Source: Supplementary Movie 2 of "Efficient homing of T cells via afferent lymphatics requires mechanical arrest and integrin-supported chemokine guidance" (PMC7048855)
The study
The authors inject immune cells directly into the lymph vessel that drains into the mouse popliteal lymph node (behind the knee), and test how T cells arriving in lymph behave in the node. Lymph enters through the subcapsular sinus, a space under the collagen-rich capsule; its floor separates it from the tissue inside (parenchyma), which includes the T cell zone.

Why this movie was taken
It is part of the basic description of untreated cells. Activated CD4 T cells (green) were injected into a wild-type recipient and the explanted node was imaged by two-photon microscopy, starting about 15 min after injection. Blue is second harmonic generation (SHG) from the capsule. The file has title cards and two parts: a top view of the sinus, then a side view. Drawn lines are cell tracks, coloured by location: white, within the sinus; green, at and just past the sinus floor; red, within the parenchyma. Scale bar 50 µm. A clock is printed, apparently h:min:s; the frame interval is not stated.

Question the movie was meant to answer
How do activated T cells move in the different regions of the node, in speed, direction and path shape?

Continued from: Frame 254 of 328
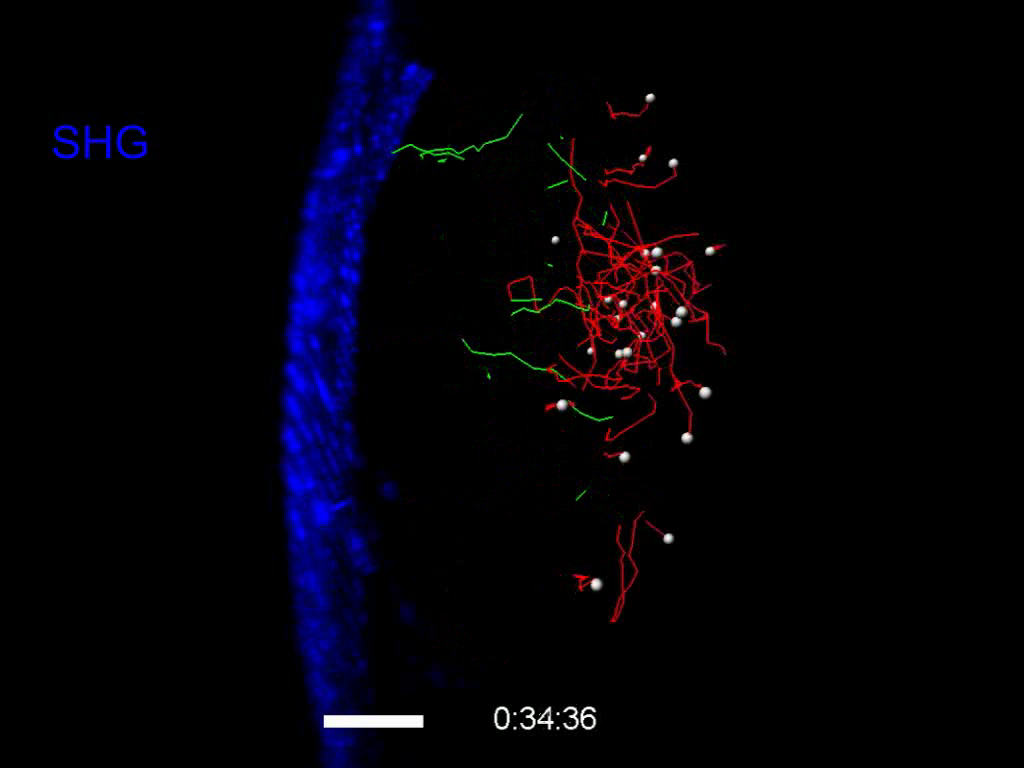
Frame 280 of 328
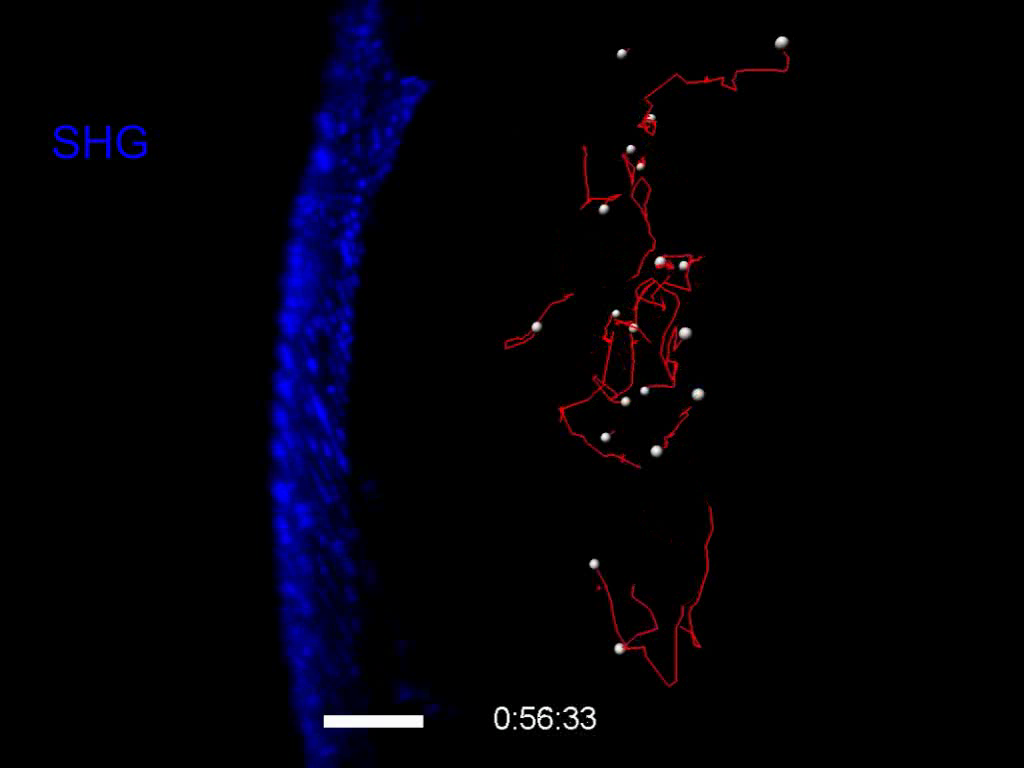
The tracked T cells have stopped advancing as a group and now spread within the parenchyma. Their mean depth stays near 140 µm from the capsule over 22 minutes, while they fan out along it. They have also slowed: the typical step is about 3–3.5 µm/min, roughly half that of the inward front, and over a third of steps are below 2 µm/min. Pausing and loss of heading therefore both contribute. Some stay fast: one cell runs about 90 µm parallel to the capsule in 11 minutes (about 8 µm/min), then hooks sharply. Another goes some 65 µm deeper in bursts and pauses, and a few hover in place.

One cell heads back toward the capsule, then turns inward again about 75 µm short of it. No tracked cell is seen re-entering the sinus, though one reversal cannot show that a cue repels cells from the floor.

This fits a guidance field that is steep near the floor and flat deeper in, perhaps because stromal CCL21 is widespread there. A limit to the imaged depth could also hold the mean steady. The last floor-crossing trails fade by about 45 minutes, but trails outlast the cells' passage by some 17 minutes, so the tracked wave of entry had ended well before.

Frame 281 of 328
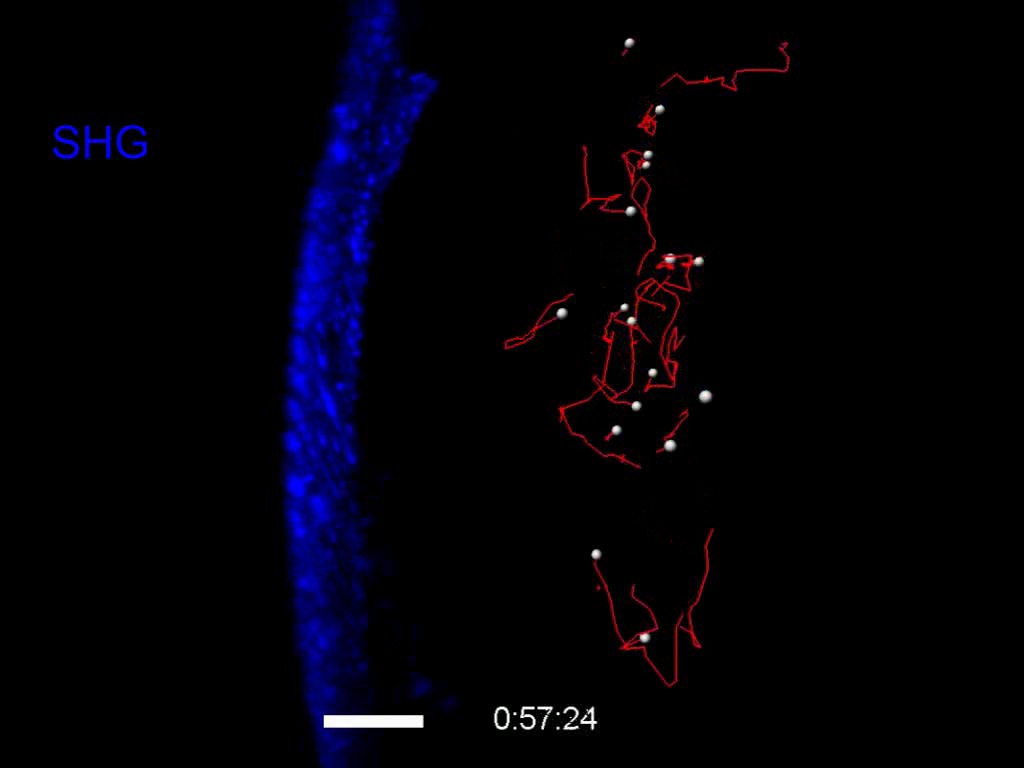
The T cells show no new shared heading: most of their inward step over these 51 seconds is movement of the node itself. The SHG-marked capsule shifts about 5–7 µm toward the parenchyma, and most tracked cells shift by about the same distance in the same direction, including ones that had been hovering. Such a joint step probably reflects settling of the explanted tissue or stage drift, not a sudden chemokine response, which would move cells relative to the capsule.

With that shift subtracted, motility is uneven as before. Many cells have barely moved, while a few crawl about 7–9 µm, near 10 µm/min. Among these is the cell that had turned back from the capsule, which is still moving inward and now lies roughly 100 µm from it. Its renewed inward run is therefore real, though still a single example. Two tracks end here, which cannot be read as cells stopping or dying.

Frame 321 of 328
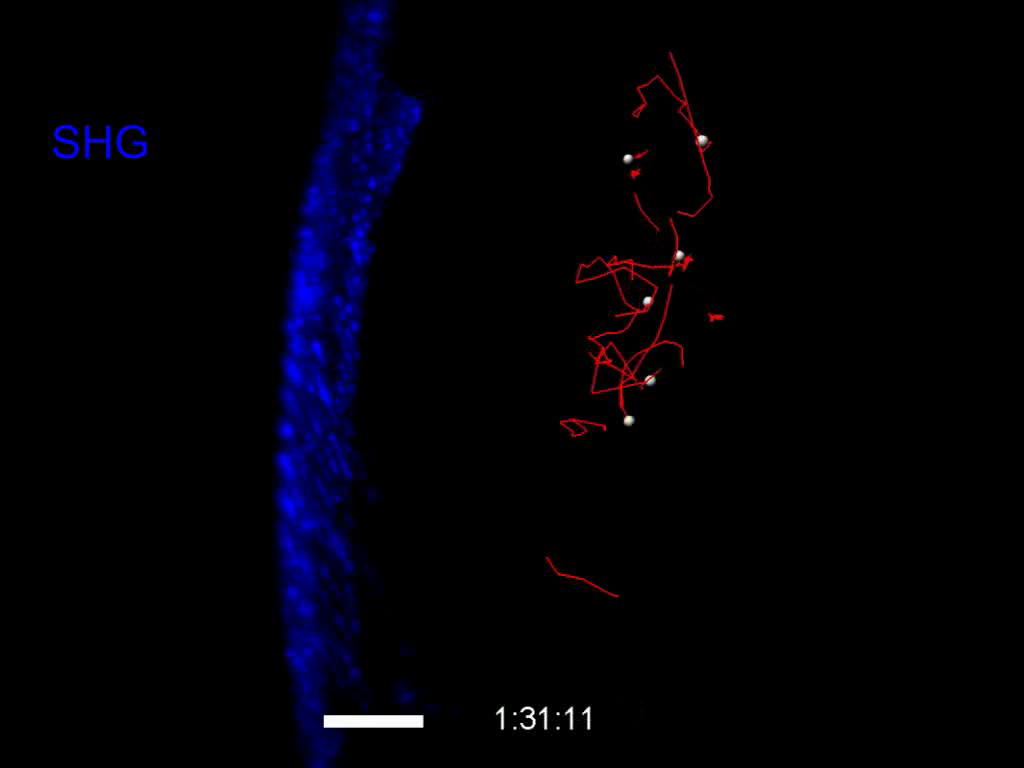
The T cells keep exploring the parenchyma without advancing as a group: over 34 minutes the tracked cells stay centred near 135–145 µm from the capsule, on paths that cross, loop and run sideways, and about a third of their steps are pauses. One cell runs about 70 µm roughly parallel to the capsule.

Two more cells head outward and come back. One crawls about 40 µm toward the capsule in 6 minutes (about 7 µm/min), to within roughly 100 µm of it, then reverses and nearly retraces its path. Another, which had hovered in place for over 20 minutes, moves some 20 µm outward and loops back. Its pause was therefore reversible, perhaps a contact with a stromal or dendritic cell, neither of which is labelled.

The inward turn from before is thus no longer a single example. Still, ordinary random turning could give these returns, and only about six tracked cells remain, so a cue that keeps cells inside is not shown.

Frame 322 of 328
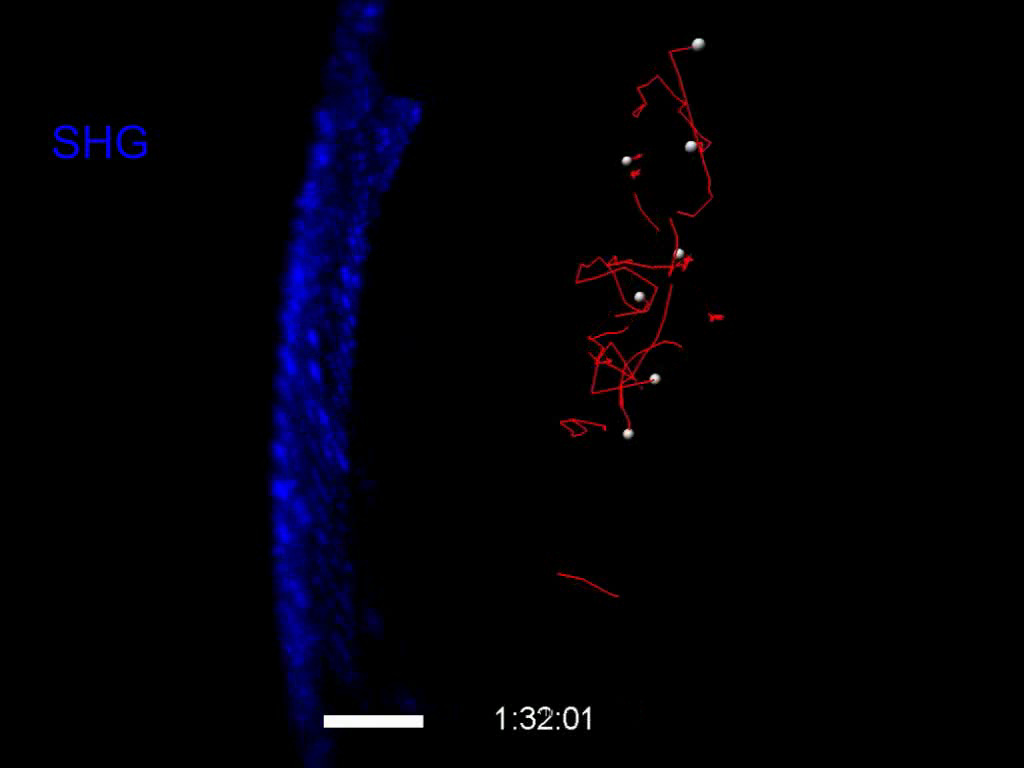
The T cells keep moving independently within the parenchyma over these 50 seconds, with no common heading and no sign of return to the sinus. One crawls about 7 µm along the capsule direction (near 8 µm/min), while two others barely move. Two more step roughly 5 µm outward, but the capsule signal also shifts 2–3 µm outward, and unevenly along its length, so those steps may be partly tissue movement. The other cells do not share that shift, so it does not look like a response of the whole group.

A seventh marker reappears after one missed time point, about 15 µm deeper than where its cell had reached on a path along the capsule, joined by a sharp turn. If the tracking is right, the cell turned and moved at roughly 9 µm/min across the gap, and it was missed rather than lost.

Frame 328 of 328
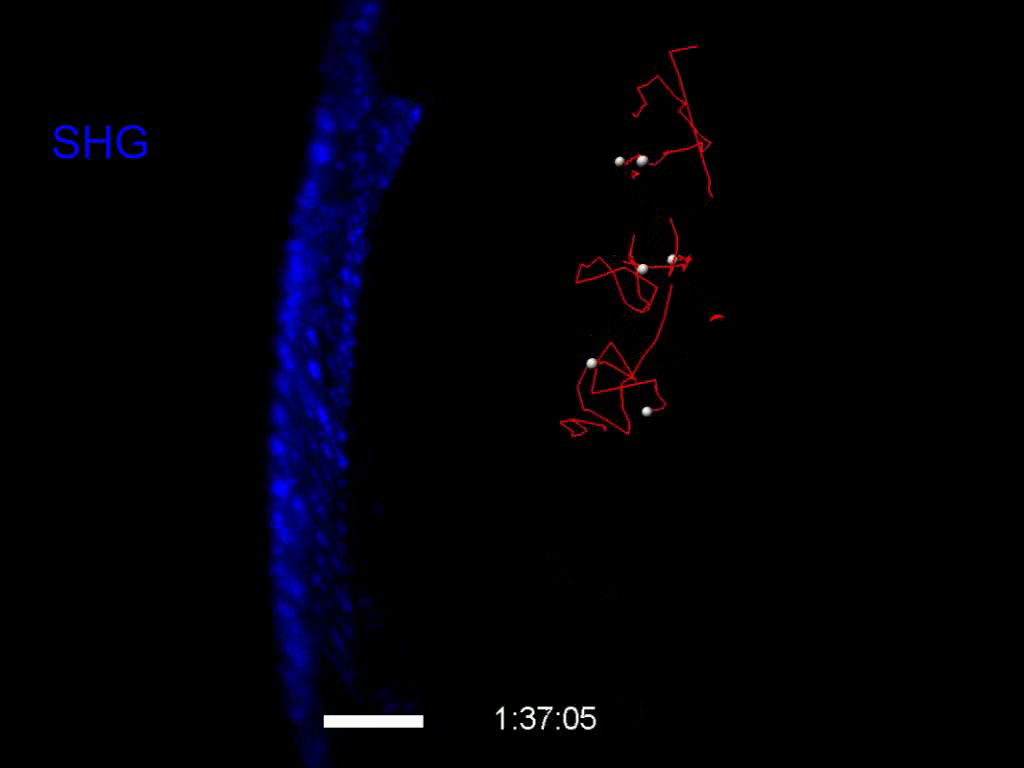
The T cells end the movie still exploring the parenchyma, with no common heading. One curves along a 55 µm path in 5 minutes (about 11 µm/min), first toward the capsule, then parallel to it. Another runs some 30 µm parallel to the capsule, then reverses at similar speed, while two stay nearly in place. A third drifts about 25 µm outward and ends roughly 10 µm from one of those still cells, perhaps a contact or only an overlap in projection. The capsule barely shifts, so these are the cells' own movements.

The cells that moved outward remain over 100 µm inside the capsule, so none re-enters the sinus. Markers vanish and return between frames, and the recently reappeared one is lost again, so marker loss is not cell loss.

Overall, the movie supports slow lateral searching in the sinus (typically under 2 µm/min, with a few fast runs), faster inward-aligned migration past its floor (about 6–7 µm/min) and slower, turning paths deeper in (about 3–4 µm/min, with frequent pauses). Speed and guidance therefore change together; a CCR7–CCL21 gradient would explain the alignment but is untested here.

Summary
Lymph carries activated T cells into the subcapsular sinus, where they must find and cross the floor, then search the parenchyma. In the top view (0 to about 51 min, starting about 15 min after injection), most sinus T cells barely move; the minority that crawl do so in persistent runs broken by turns and reversals, with no shared heading. Cells in view fall by more than half, from floor crossing or from cells leaving the imaged volume, and about 40 are still tracked at the end.

In the side view, with its own clock, tracked cells start mostly within 50 µm of the capsule. By 35 min their centre lies roughly 140 µm inside it, with about half of the advance in the first 12 min. Outer paths point mainly inward, and no tracked cell is left within 60 µm of the capsule after about 28 min. From then until 1:37 the cells loop, run sideways and pause without a further inward advance after 35 min, and no tracked cell re-enters the sinus. CCR7 sensing a CCL21 gradient that is steep near the floor and flat deeper in would explain this, but neither is tested here. In the study's companion movie, T cells treated with pertussis toxin, which blocks Gi-coupled chemokine receptors, stay almost entirely along the capsule for 40 min; that supports a chemokine cue without naming the receptor.

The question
The movie answers all three parts. In the sinus, movement is slow and without shared heading (frames 98–160): about two thirds of steps are below 2 µm/min and the mean is 2–3, although this view hides inward movement. At and past the floor, cells are fastest and straightest, at about 6–7 µm/min with some 80% of steps inward to roughly 100 µm deep (frame 254). In the parenchyma, paths turn, cross and loop at a typical 3–4 µm/min with frequent pauses (frames 254–328), consistent with a random walk but not proof of one. Fast runs of 7–12 µm/min occur in every region, so what differs is how often cells run and whether they share a direction. These are projected speeds from two different views, and sinus tracks include small round and clustered cells; cell-sized ones alone are still slow. The floor and T cell zone are unmarked, the track colours are the authors' assignments, and few tracks remain late on.

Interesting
1. Sinus T cells differ widely in motility: a minority run tens of micrometres while most barely move (frames 98–160). They may differ in activation, adhesion or health. In a companion movie, cells lacking four integrin chains still crawl in the sinus beside wild-type cells, so these integrins are not required for crawling. The difference is clear, its cause unknown. Viability dye, labelled floor macrophages and an activation reporter would help separate these.

2. Some T cells reverse and nearly retrace their paths, in the sinus (frame 115) and in the parenchyma (frame 321). They may be following physical strands, such as stromal fibres in the parenchyma. I am unsure, since projection can make separate paths overlap. Imaging labelled stroma and comparing overlap in 3D with simulated turning would test it.

3. Parenchymal cells that head outward turn back or stay well short of the capsule (frames 280–328), with none re-entering the sinus. A cue near the floor may keep them inside, but random turning among few cells could look the same. Long 3D tracks should show whether inward turns become more frequent near the floor, and whether CCR7-deficient cells injected beside wild-type ones lose that bias.

